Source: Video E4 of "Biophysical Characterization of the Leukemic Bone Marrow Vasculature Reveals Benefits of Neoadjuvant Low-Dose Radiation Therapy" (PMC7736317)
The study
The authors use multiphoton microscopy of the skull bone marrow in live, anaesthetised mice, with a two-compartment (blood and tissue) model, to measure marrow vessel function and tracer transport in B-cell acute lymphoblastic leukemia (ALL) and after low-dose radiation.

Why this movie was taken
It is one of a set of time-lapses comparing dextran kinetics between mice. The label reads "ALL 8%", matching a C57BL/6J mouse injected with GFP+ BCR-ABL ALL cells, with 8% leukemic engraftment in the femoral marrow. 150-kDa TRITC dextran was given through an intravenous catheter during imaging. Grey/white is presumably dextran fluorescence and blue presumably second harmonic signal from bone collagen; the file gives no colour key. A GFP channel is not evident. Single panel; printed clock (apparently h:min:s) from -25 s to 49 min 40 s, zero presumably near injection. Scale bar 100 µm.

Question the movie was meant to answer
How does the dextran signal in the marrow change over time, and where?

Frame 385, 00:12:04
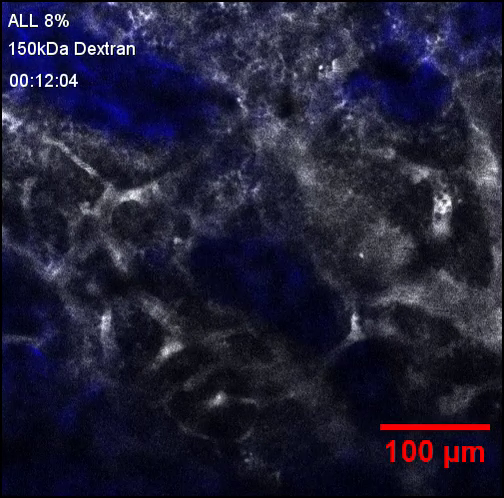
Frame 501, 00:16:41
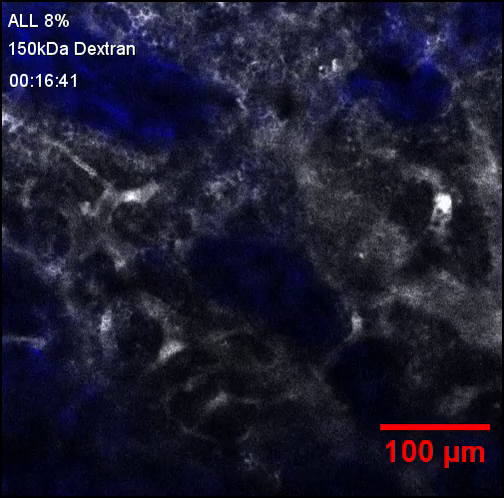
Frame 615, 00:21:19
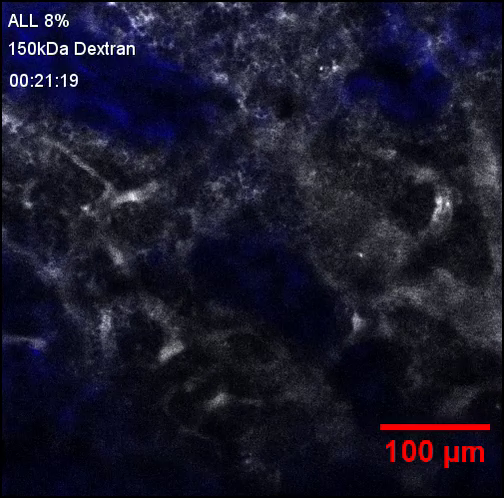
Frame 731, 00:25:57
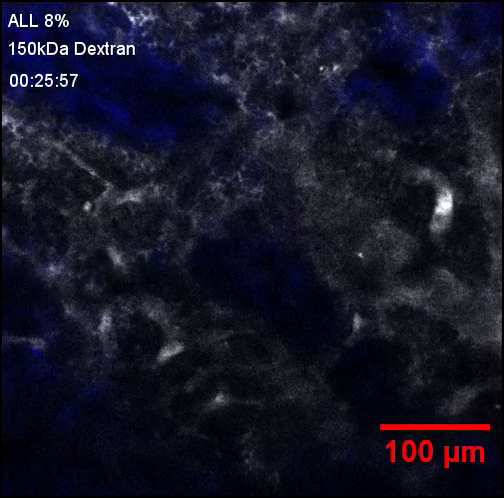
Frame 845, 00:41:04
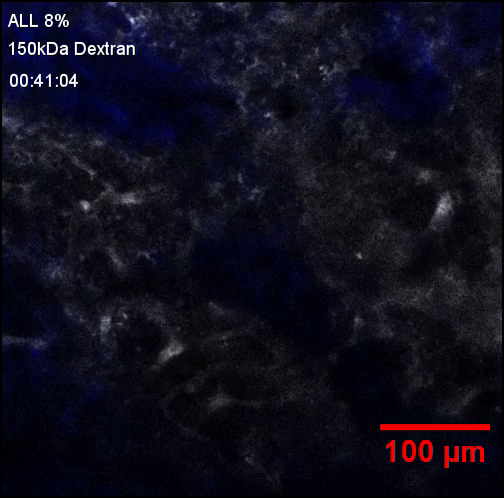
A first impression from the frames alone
Cell-sized gaps stay parked in one vessel for minutes, then the lumen switches between bright, streaked and bright again. Seen: dark round gaps about 5-8 µm wide hold similar positions from about 9.6 to 13.7 min. They rearrange near 14-15 min, and the upper lumen becomes uniformly bright. The lumen becomes dimmer and streaked near 20.5-21.3 min, refills brightly by about 24 min, dims near 28 min and brightens again by 32-35 min. Known: intact blood cells exclude dextran, and flowing cells would be replaced within seconds. Inference: cells arrest or adhere in a vessel with stop-and-go flow. A single bulk-flow, well-mixed vessel compartment would not describe this segment.

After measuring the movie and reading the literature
Blood cells park, then flush, in one vessel
In one leukaemic mouse, one marrow vessel about 15 micrometres wide held the same two cell-sized gaps for about four minutes and then switched several times between a bright, steady filling and a dimmer, changing one; bright/dim steps, but not parked gaps, were also found in the healthy control movie.

What could not be tested comes first. No line scan, depth series, cell label or GFP channel accompanies this movie, so flow, adhesion and cell identity are inferred. Nothing here supports a leukaemia-specific effect: this is one segment in one leukaemic mouse, and the healthy control also has vessels that step in brightness.

The observation itself is sound. Two dark round gaps, about 5 and 7 um across, stay within roughly 3 px from 9.7 to about 13.5 min, through 18-20 distinct images. They rearrange, and at 15.1 min the upper lumen rises from 128 to 204 grey levels in one imaging interval. It remains bright to about 19.5 min, falls to 102 by 20.5, recovers gradually to 194 by 24, drops to 86 at 28, and partly brightens again near 34.5 min.

A further test asked whether the cell-scale pattern is renewed between images. Its relative change is 0.047 while parked, 0.056 and 0.035 while bright, and 0.125-0.134 while streaked or dim; neighbouring vessels stay between 0.044 and 0.076 in those phases. Dim phases therefore contain moving material, and the parked phase does not. The bright value is less informative, since clipping and fast flow also give low numbers. Tissue around the segment keeps its pattern at all three steps tested (r at least 0.959), and lumen width drifts slowly from 17.4 to 14.7 px without following the steps. A local tilt or remote constriction remains possible.

The favoured reading is arrested cells followed by alternation between cell-poor and cell-carrying filling. Sinusoids hold about 45% red cells, predicting a 1.8-fold change on replacement by plasma; 2.1-fold is seen. Some gaps persist in the bright phase, so it is not purely plasma.

In the control, four regions exceed the same step threshold, against four here, two of them this segment; the irradiated control has none. Two control segments were traced, but one is heavily clipped and parked gaps were not shown. This does not contradict the authors, who deny opening and closing, not brightness steps, in that control.

The source already reports nonmoving cells and labels clustering and clearance in Video E6. Its still of this movie happens to show the parked gaps, unlabelled. Stationary red-cell shadows are also the accepted sign of stalls in brain capillaries, most under 8 s (PMC10495839). What is left is a clear, longer-lasting example with timed cycles: a known kind of event.

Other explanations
1) Local tilt or focus shift through a flowing vessel: 10%. Against: field unchanged, ring pattern kept at all 3 steps tested, r 0.959-0.971. For: lumen outline slants after 15 min and the lower end blurs out of plane. No z-stack.
2) Constriction and reopening here: 7%. Mean width 17.4 parked, 16.2 bright, 15.8 streaked, 15.1 bright, 14.7 dim: a slow narrowing that does not follow the steps. One-row widths of 7-13 px near 14.1-14.9 min are broken up by gaps. Constriction elsewhere is not excluded.
3) Red cells sinking below the plane in stopped blood: a sub-form of the main explanation. Fits gradual brightening at 22.7-24 min, not the one-image step at 15.1. Untested.
4) Gaps not in the lumen: about 5%; the sites later fill with dextran.
5) Bleaching or display change: under 2%; other vessels fall smoothly.
6) Repeated frames faking persistence: rejected.

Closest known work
Nearest: PMC7736317, the source (opened). Same: nonmoving intravascular cells, clustering then clearance, in ALL marrow. Left as new: this segment's timed parked phase and bright/dim cycles without visible closure, and bright/dim steps in its control.
PMC10495839 (opened at passages): brain capillaries; a stall is defined as red-cell shadows staying still in consecutive two-photon frames, with correlated intensity; most stalls last under 8 s. Same sign and same test; differs in organ, vessel size and duration (about 4 min here), and 12 s sampling here cannot see short stalls.
PMC7156750 (opened at passages): calvarial sinusoids 20.8 um, 0.2 mm/s, 44.8% red cells; no stalls in the passages read.
PMC8962364, PMC5598545: search openings only, not opened.

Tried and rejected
Whole-field focus, drift, gain and repeated frames. Trapped old dextran alone: the lumen re-brightens. Systemic event: a left junction rises 98-102 to 118-123 at 15.1 min with the segment but has no difference-map step at 20 or 28 min; 1 coincidence of 3 steps. Automatic gap tracks of 10+ images (main 20, control 8, irradiated 0): discarded, many hits are fixed outlines and intervals differ. Counts of stepping regions do not favour leukaemia (main 4, control 4, irradiated 0), and the two main regions outside this segment fall in early filling. Lower threshold 0.35: main 10, control 4, irradiated 2, several in main also early or very small. Lag correlation: not diagnostic alone. Control renewal test: segment A 0.025 bright against 0.059 dim is not usable because of clipping; B 0.061 against 0.071 and 0.108 is weak.

